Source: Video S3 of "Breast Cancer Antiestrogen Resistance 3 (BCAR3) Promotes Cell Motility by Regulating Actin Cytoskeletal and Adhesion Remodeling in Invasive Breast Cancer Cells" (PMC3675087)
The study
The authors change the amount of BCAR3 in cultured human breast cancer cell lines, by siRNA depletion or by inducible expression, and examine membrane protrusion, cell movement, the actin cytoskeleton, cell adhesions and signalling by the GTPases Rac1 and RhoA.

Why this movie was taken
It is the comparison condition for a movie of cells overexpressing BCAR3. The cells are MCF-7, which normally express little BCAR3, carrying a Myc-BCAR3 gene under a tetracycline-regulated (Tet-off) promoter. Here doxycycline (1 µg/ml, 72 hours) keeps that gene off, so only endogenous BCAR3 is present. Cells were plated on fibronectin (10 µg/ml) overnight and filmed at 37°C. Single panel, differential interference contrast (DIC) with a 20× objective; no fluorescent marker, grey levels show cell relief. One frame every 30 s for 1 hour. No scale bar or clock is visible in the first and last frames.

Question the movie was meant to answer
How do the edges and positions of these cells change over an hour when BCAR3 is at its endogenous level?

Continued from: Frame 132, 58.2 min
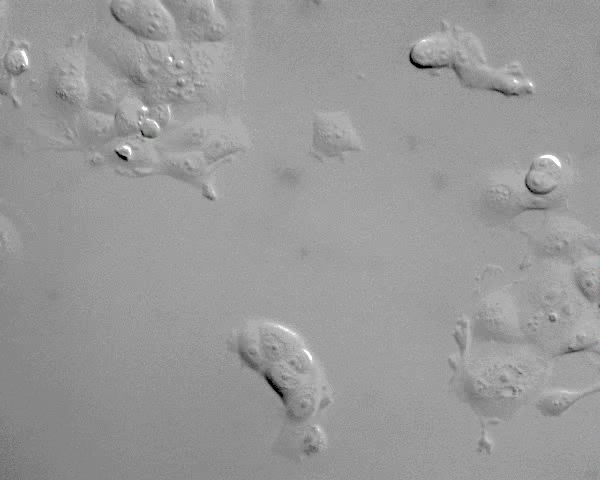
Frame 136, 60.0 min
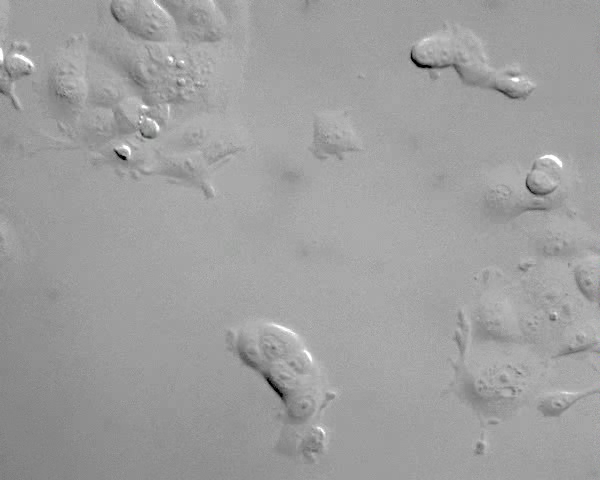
The cells end the hour reworking thin margins, with little movement of nuclei in this last interval. At the upper-left island's lower border, a smooth fold breaks into small knobs from about 59 min, probably a ruffle or lamellar edge collapsing under tension, and the stalk nearby slims at its tip; the fine streaks farther along that border stay in place. The refractile cell at the island's far side keeps its tail but turns from round to angular in the last half-minute, too quickly for ordinary spreading; cortical contraction is likelier.

In the lower-right group, the upper flat cell carries a thin, arched fan over open fibronectin whose folds thicken while its outer border does not advance, as in a lamella that ruffles without gaining ground. The flat cell's branched process compacts into a bead on its stem. The angular cell keeps its lower tabs for nearly three minutes, without widening them into a lamellipodium. The pair's blebbing end gathers into a broader lobe, and the compact cluster's trailing cell stays thick and granular.

With endogenous BCAR3, edges fluctuate over minutes and most bodies move slowly, by up to about a nucleus in the hour. This movie alone cannot assign that to BCAR3.

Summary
MCF-7 cells hold each other through E-cadherin junctions and fibronectin through integrins. Edges advance when Rac1-driven actin outpushes actomyosin tension, and retract when tension beats adhesion. Here exposed margins cycle over minutes while bodies creep. From 3.6 min the isolated angular cell forms and withdraws knobs, often within a minute or two, between corners that mostly hold. Tension sometimes wins: one cell of the pair rounds by 10.2 min, a strand on the compact cluster disappears at 15–16 min, a lower-right process is lost at 39–41 min, and the compact cluster's trailing cell rounds up at 56–58 min.

Spreading is slow and local. A cell beside the small tall cluster bulges outward from about 11 min and is flat, with its nucleus visible, by 24 min; the refractile body above it slides lower by about 0.6 of its own width, mostly at 20–40 min. Thin streaks extend from the upper-left island over open fibronectin from about 47.6 min.

The pair travels together by about one rounded-cell width: the blebbing front advances mainly in the first ten minutes and again from about 26 min, and the rounded rear follows mainly after 33 min. The compact cluster's arched border holds throughout.

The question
Largely answered for this field. With endogenous BCAR3, most edges fluctuate over minutes without a broad, sustained lamellipodium. The flat lower-right cell's nucleus, the angular cell and the compact cluster's main body move by less than about half a nucleus in an hour. Others creep: a nucleus on the upper-left island's open side shifts by about one nuclear diameter, mostly after 20 min; a cell at the lower-right group's outer side slides inward by about as much between 24 and 50 min; and the left-edge cell slowly withdraws. These directions differ, so stage drift does not explain them. Cells flatten onto limited areas of fibronectin, but none crosses the open space.

In the BCAR3-overexpression movie (Video S4), cell footprints overlap less after ten minutes (about 0.6, against 0.8 here). Those cells are mostly single or in small groups, and per length of edge the turnover is only about a quarter higher. One field each, with different crowding, cannot isolate BCAR3. There is no scale bar, and changing focus hides the thinnest margins.

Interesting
1. The pair moves toward its persistently blebbing front, and from about 18 min blebs and later a fan also form near the contact. Blebs could drive this movement, or simply accompany traction or weak attachment. I am confident of the displacement, but not of the mechanism. Imaging membrane, F-actin and paxillin, with traction microscopy and acute myosin or Arp2/3 inhibition, would separate these.

2. The refractile body on the small tall cluster looks like one rounded cell at 13–16 min, is crossed by bands from about 18.7 min and is clearly two-lobed by about 41 min. This could be a slow or late division, or two poorly attached cells rolling over one another as the support beneath flattens. No chromosome plate or furrow is seen forming, and the groove's sharpness varies with focus, so my confidence in division is low. Histone and tubulin reporters, with longer filming, would show chromosome segregation and a midbody.

3. The angular cell keeps most of its corners while protrusions repeatedly fail between them, some lasting under a minute and one about four. Stable adhesions may coexist with brief actin assembly or blebs that never anchor. The pattern is clear, but its cause is uncertain. Imaging paxillin, F-actin and a Rac1 biosensor, then optogenetically activating Rac1 at one edge, would test whether Rac1 activity or adhesion formation is limiting.

